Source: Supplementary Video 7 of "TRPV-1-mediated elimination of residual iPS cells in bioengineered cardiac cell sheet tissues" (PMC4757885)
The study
The authors grow heart cells (cardiomyocytes and fibroblasts) from human induced pluripotent stem (iPS) cells and make them into cell sheets. They test how culture at 42 °C, or drugs that activate the heat-sensitive channel TRPV-1, affects undifferentiated iPS cells and the iPS cell-derived heart cells.

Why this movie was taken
It is the constant-temperature control for the sheet-making experiment; a companion movie shows a preparation kept at 42 °C from day 1 to day 3. After cardiac differentiation, cells were plated as a dense layer (2.1 × 10^5 cells/cm2) on a temperature-responsive dish in DMEM with 10% FBS and kept at 37 °C for 4 days. It appears to have been filmed before cooling to detach the sheet. Single transmitted-light view, apparently phase contrast, no fluorescent marker; original magnification ×10. No scale bar or clock is shown; frame interval, total duration and the exact iPS line are not stated.

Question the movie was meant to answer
What movement, if any, does the cell layer show after 4 days at 37 °C, and where in the field?

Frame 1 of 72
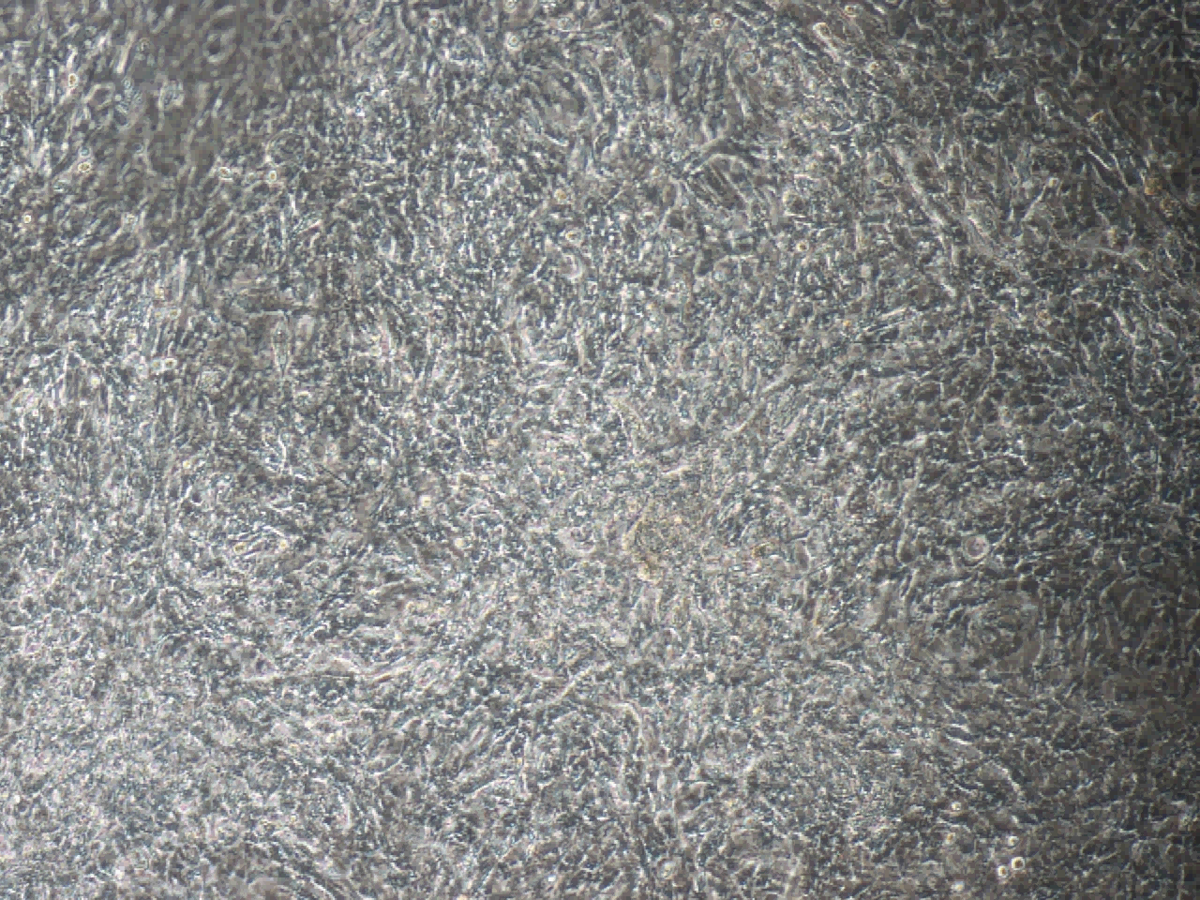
The heart cells, four days after plating at 37 °C, have formed a confluent, tightly packed layer on the temperature-responsive dish, and no cell-free gaps stand out. Phase contrast shows only cell edges and thickness: elongated cells lie in locally aligned streams and curved swirls, between areas of finer, granular texture. Spindle-shaped fibroblasts probably make up many of the streams, but without a marker neither they nor the cardiomyocytes can be identified by shape. The few small, round, bright bodies are probably dead or loosely attached cells, so most of the layer looks well spread and attached.

In cardiomyocytes generally, each action potential lets calcium in through L-type channels, which triggers further release from the sarcoplasmic reticulum; calcium binds troponin, myosin pulls on actin, and the cell shortens until calcium is pumped away. Gap junctions pass the excitation on, while adherens junctions and matrix pass on the pull. Fibroblasts supply matrix and do not beat, but can be tugged by neighbours.

The movie therefore tests whether enough cardiomyocytes are present and coupled at constant 37 °C to move the layer rhythmically, and whether together or in patches. One still frame cannot show whether the layer is beating, or at which phase it was caught.

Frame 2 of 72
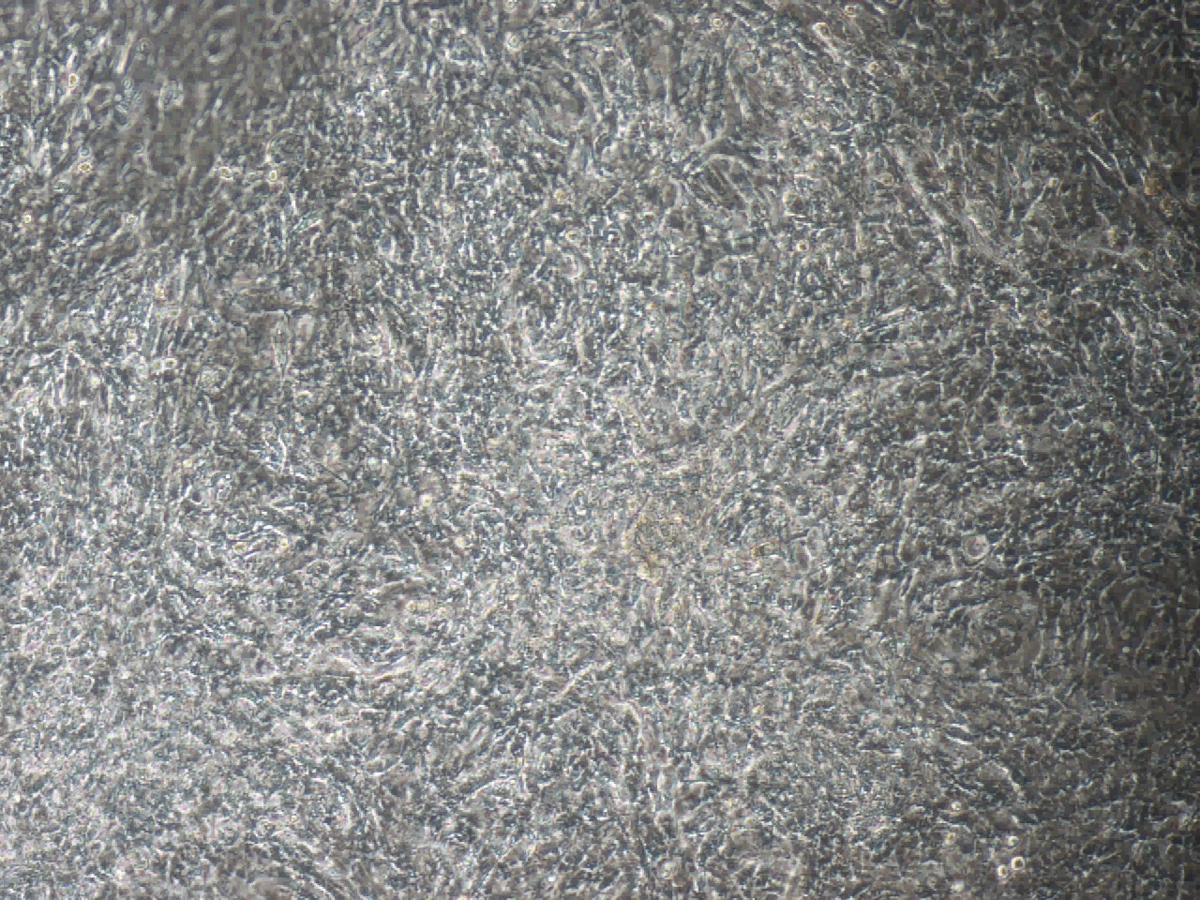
The layer shifts in patches over this first step, by small amounts and in different directions. Elongated cells in the stream beside the paired round bodies slide along it by about a pixel, while the lower edge of the central granular patch shifts the opposite way by a similar amount. The round bodies themselves barely move, and much of the layer changes by less than a third of a pixel.

A shift of the dish or camera would carry every cell the same way, so opposed local shifts fit cells pulling on, or being released by, their neighbours. In cardiomyocytes generally, pumping calcium back into the sarcoplasmic reticulum lets myosin release actin, and stretched junctions and matrix then pull the cell back to length. Two frames cannot say which patch is shortening and which is relaxing, nor whether the movement repeats. With the frame interval unknown, its speed cannot be given either.

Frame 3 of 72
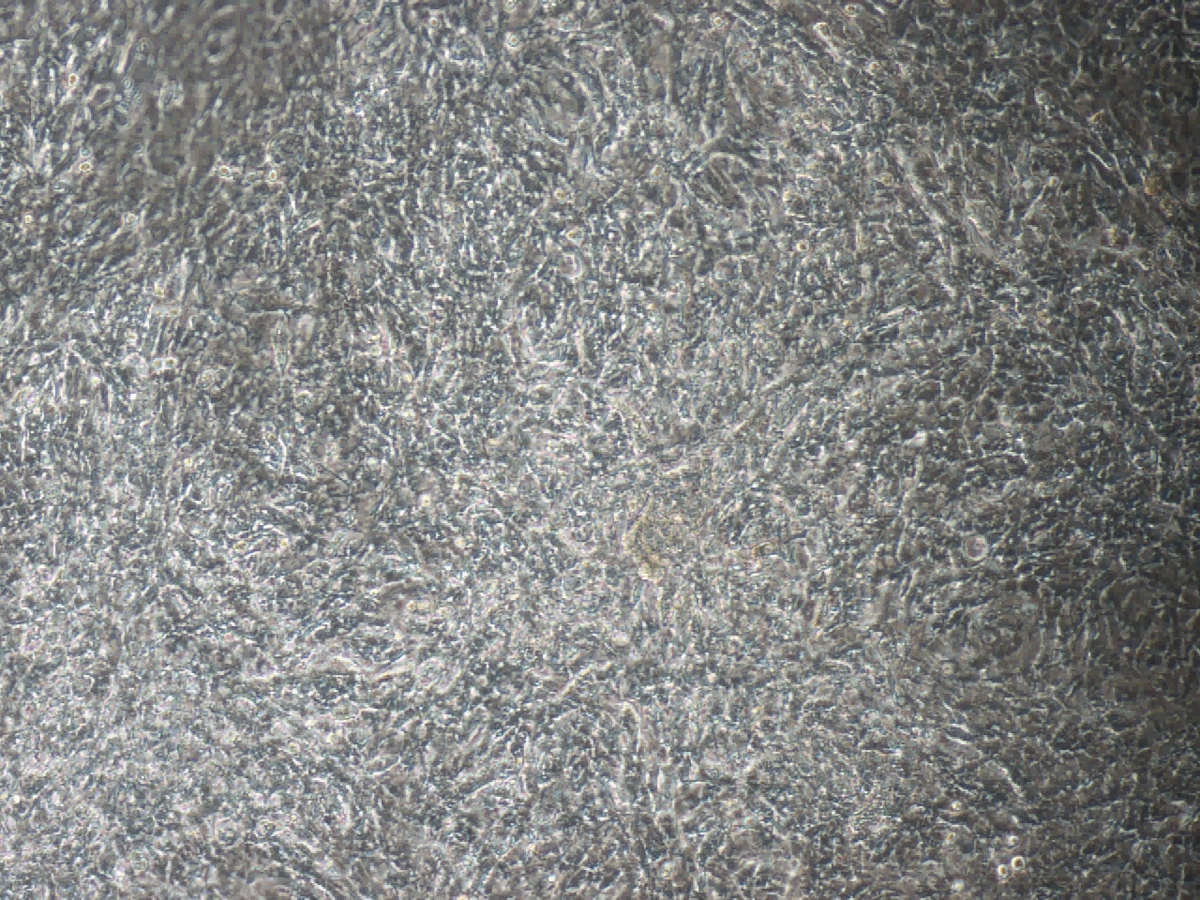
The movement continues, so the layer is not at rest. The stream cells beside the paired round bodies slide nearly two pixels farther in the direction they had started, and the round bodies and the wavy cell border below them follow by a little over half a pixel. The lower edge of the central granular patch, which had moved on the last step, now comes back.

The return at the central patch is what elastic recoil of cell junctions and matrix would do once cardiomyocytes let go. The bodies and border move less than the stream, as expected if they are carried passively by neighbours instead of generating the pull. The stream and the central patch are not quite in step: the stream was already moving back while the patch was still travelling out. Coupled patches in heart-cell layers can be slightly offset because excitation takes time to pass through gap junctions, but one pair of steps is little evidence for that here.

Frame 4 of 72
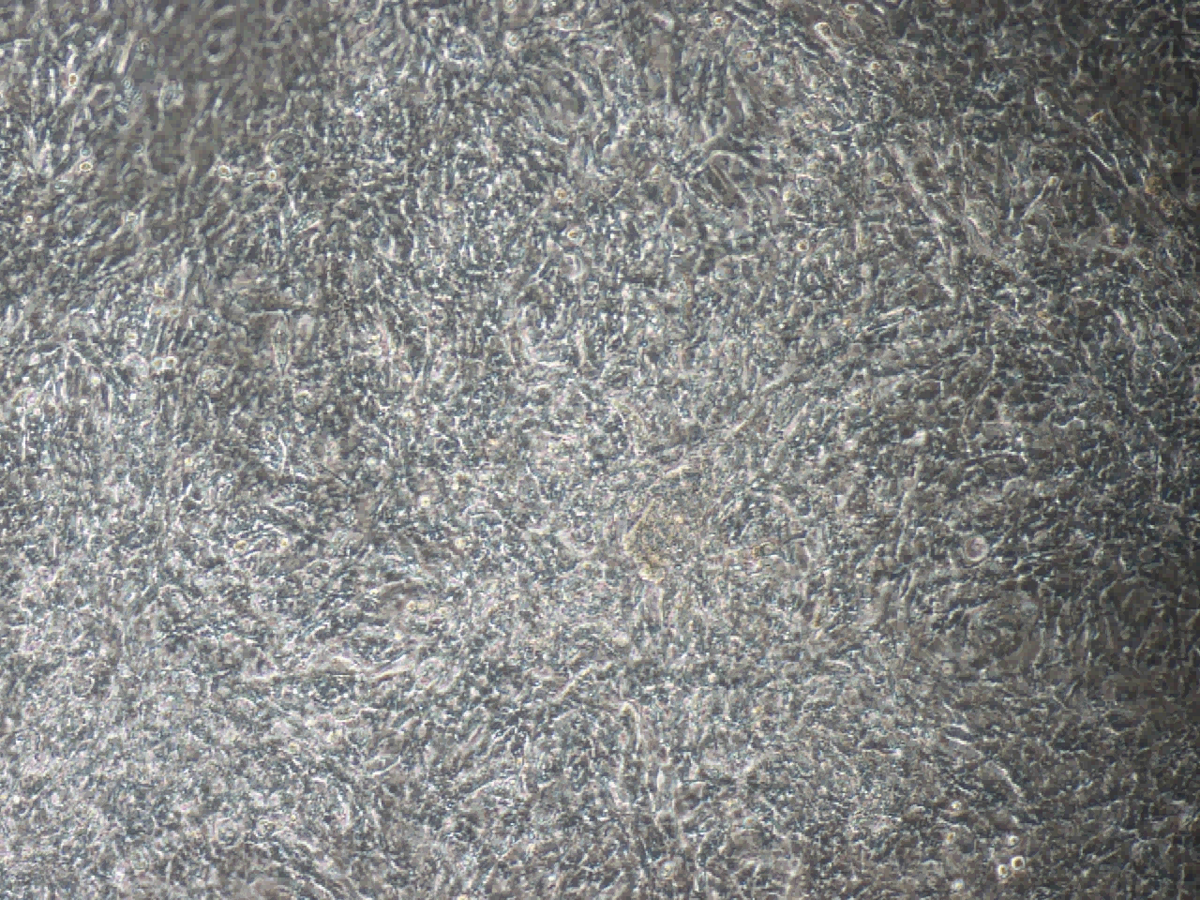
Most of the layer settles toward one extreme of its movement, probably the relaxed state. The stream beside the paired round bodies has almost stopped. The lower edge of the central granular patch is still travelling back, by nearly a pixel, so the patch finishes slightly after the stream.

Slowing to a near stop fits cardiomyocytes whose myosin has released actin, with junctions, matrix and adhesion to the warm dish restoring the cells' resting length. The round bodies and the wavy border make only small further shifts in the same sense, as passengers would.

This gives the movement a shape, out and then back, at the central patch, though not yet a rhythm. A fresh pull from this position, in the direction opposite to the recent return, would make beating the best explanation; cell crawling would not reverse.

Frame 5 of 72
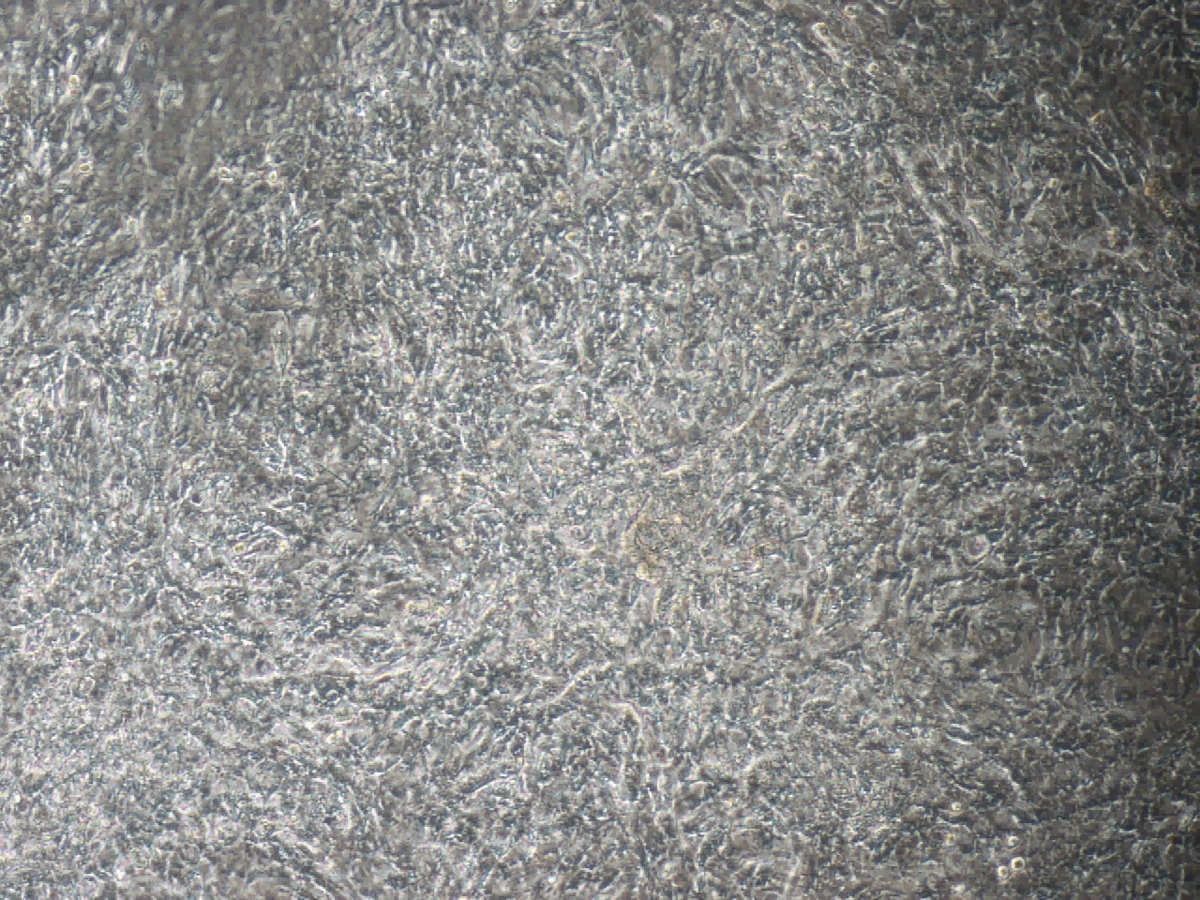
The layer contracts. In a single step the stream beside the paired round bodies is pulled back by about four pixels, roughly a third of the diameter of one of those bodies, and the bodies and the wavy border are dragged along by about one and a half. The lower edge of the central granular patch is pulled the opposite way, by about two pixels, and a swirl at the far side of the layer also moves. Much of the layer takes part; a few peripheral areas barely shift.

Cardiomyocyte shortening is the best explanation. Cells draw together into compact areas while those between are stretched, as happens when contracting groups pull on attached neighbours. In cardiomyocytes generally, calcium entry triggers sarcoplasmic reticulum release and myosin then pulls actin, so a fast pull after a slower release is expected. The whole image also brightens and softens at this frame, which exaggerates the change in texture but cannot move cells in opposite directions.

Near-simultaneous movement across separate patches implies shared excitation, probably through gap junctions.

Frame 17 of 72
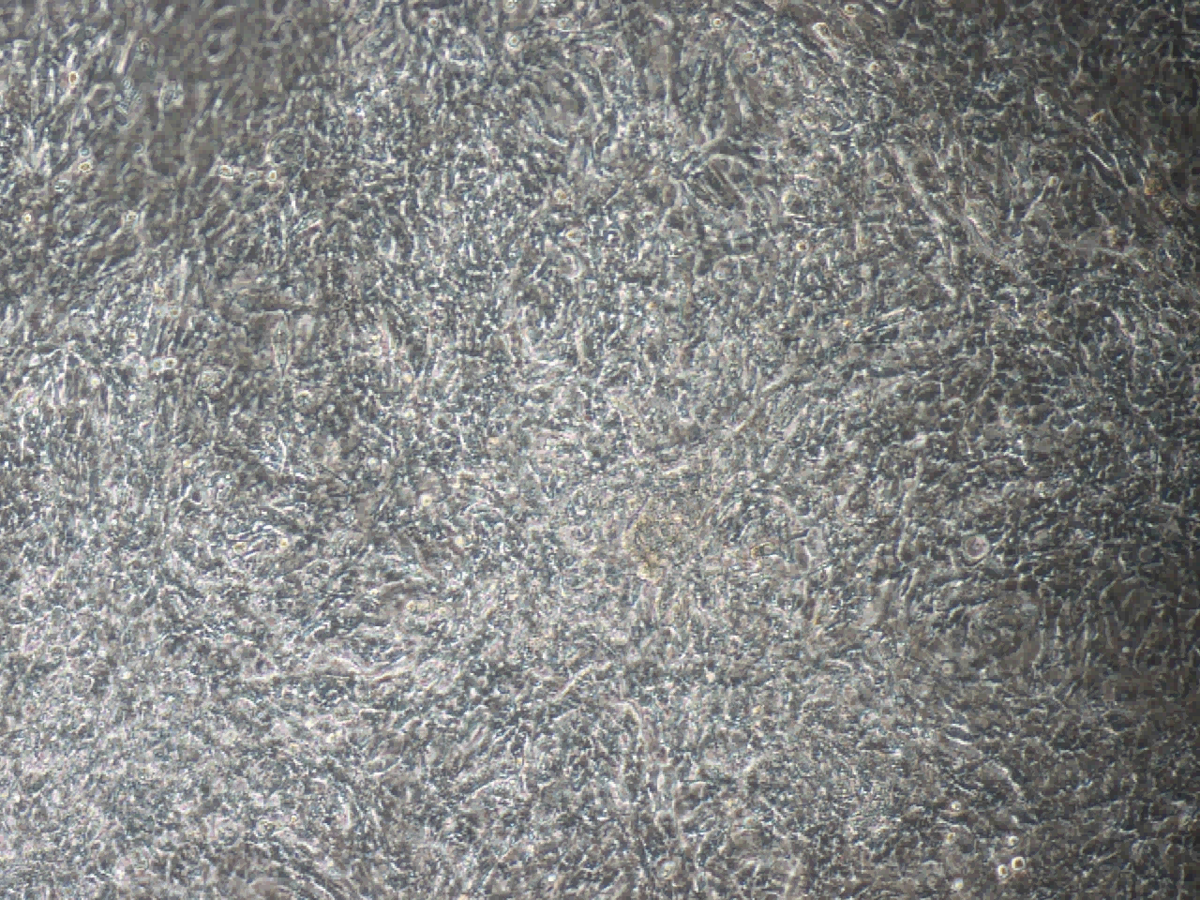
The layer beats rhythmically. After the contraction at frame 5 it relaxes and contracts again at about frames 9, 13 and 16, roughly every 3.75 frames, and at frame 17 it is partly relaxed. Each time the stream beside the paired round bodies slides the same way and back, carrying the bodies and the wavy border with it, while the lower edge of the central granular patch moves in the opposite direction. The pull at that patch is therefore real and repeats.

Recurrence in the same places and directions shows that coupled cardiomyocytes are shortening, recovering and being excited again. The cycle leaves little time at rest as sampled here. With the frame interval unknown it cannot be turned into beats per minute, and sparse sampling could disguise a faster rhythm.

The layer stays attached and opens no gaps, so adhesion withstands the repeated pull. In a peripheral area of blurrier cells, a bright cluster and a few round bodies also creep slowly one way, while other bodies there stay put. That creep does not reverse and is probably loose material drifting, separate from the beat.

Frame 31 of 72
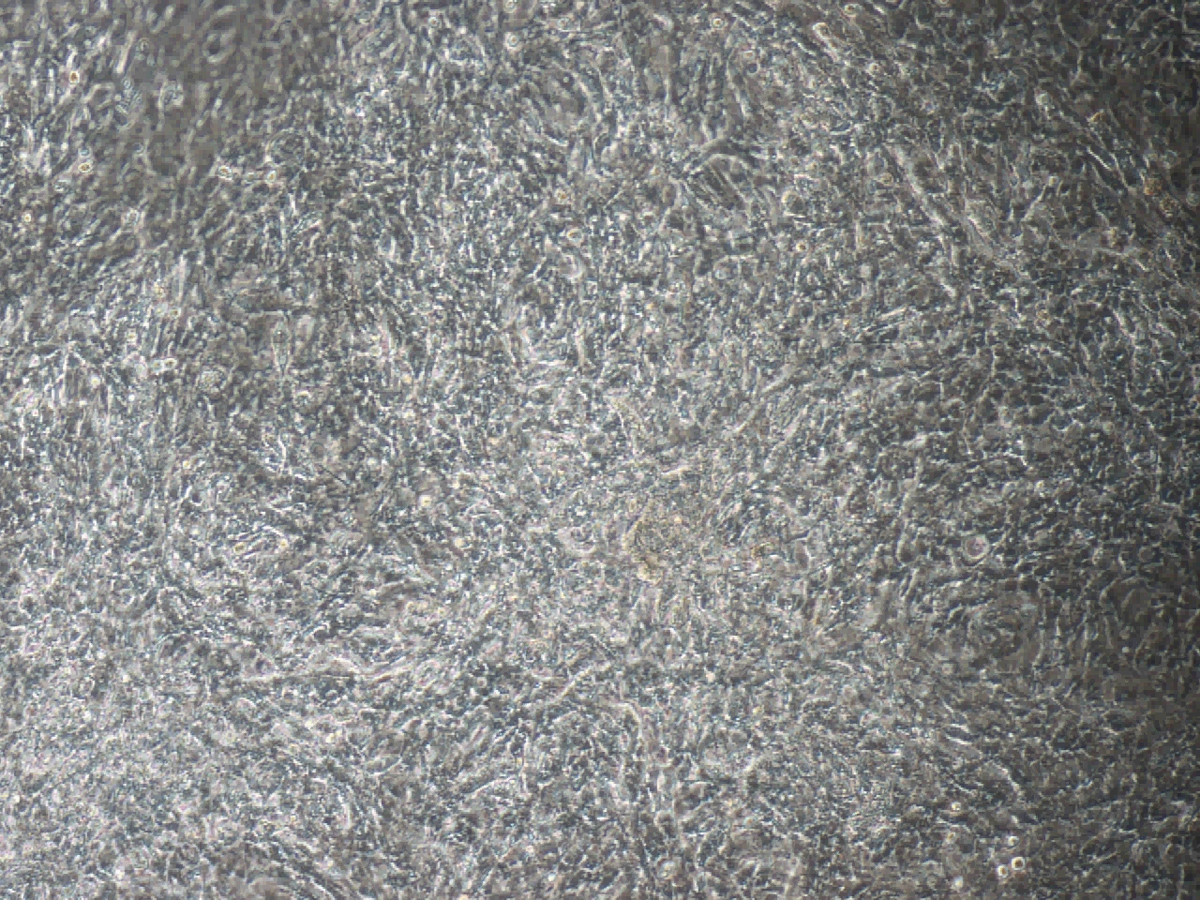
The cardiomyocytes keep beating with little change in rhythm or place, contracting at about frames 20, 24, 28 and 31, so frame 31 catches the layer contracted. The stream beside the paired round bodies, the long wavy cell border and the central granular patch repeat the same excursions. The round bodies bob by about a pixel with the cells beneath them, as passengers on a moving layer would.

The regular spacing suggests that one dominant pacemaker group, or patches locked together through gap junctions, is setting the rhythm. Independent foci would be expected to slip relative to one another, and these do not. The contractions remain strongest in particular patches, and neighbours are stretched as those patches draw in. Weaker areas may hold fewer cardiomyocytes, cells aligned differently, or more fibroblasts being tugged passively; phase contrast cannot tell these apart.

The bright cluster in the blurry peripheral area continues its slow one-way creep, reaching a nearby bright streak.

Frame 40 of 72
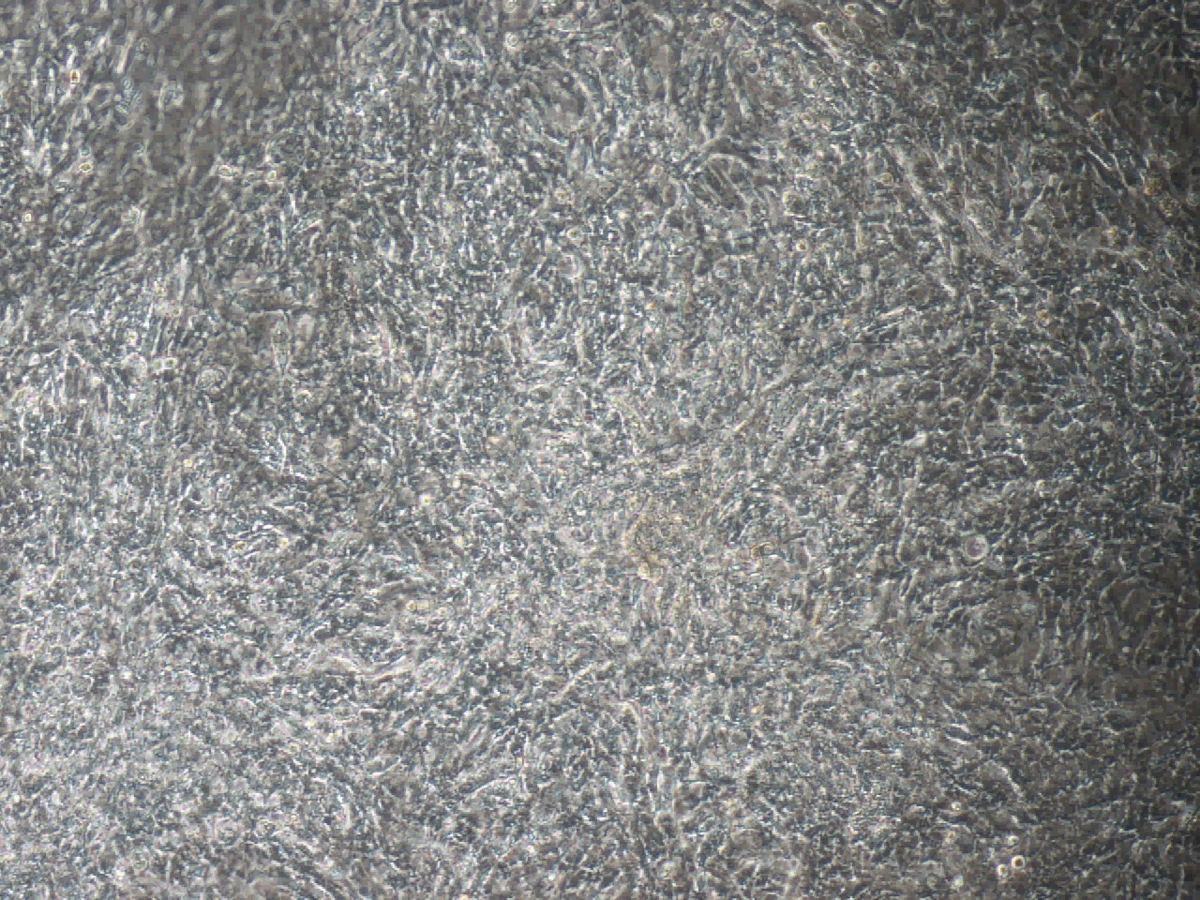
The layer goes on beating, contracting at about frames 35 and 39 and already relaxing by frame 40. Around the paired round bodies, the curved cells and the wavy border below them swing out and back with each beat; the texture change that accompanies this is largely the cells moving, not image sharpness alone.

The direction of pull still differs from patch to patch, while the timing is almost shared. The stream beside the round bodies turns slightly ahead of the central granular patch, by around a tenth of a cycle. Excitation spreading through gap junctions could produce such an offset, but so could patches with differently shaped contractions, or slow sampling. Calcium imaging would separate these.

No stream has been left shortened and no gap has opened, so each pull is followed by recovery and adhesion to the dish holds. The peripheral bright cluster has nearly stopped being distinguishable from the streak it drifted into.

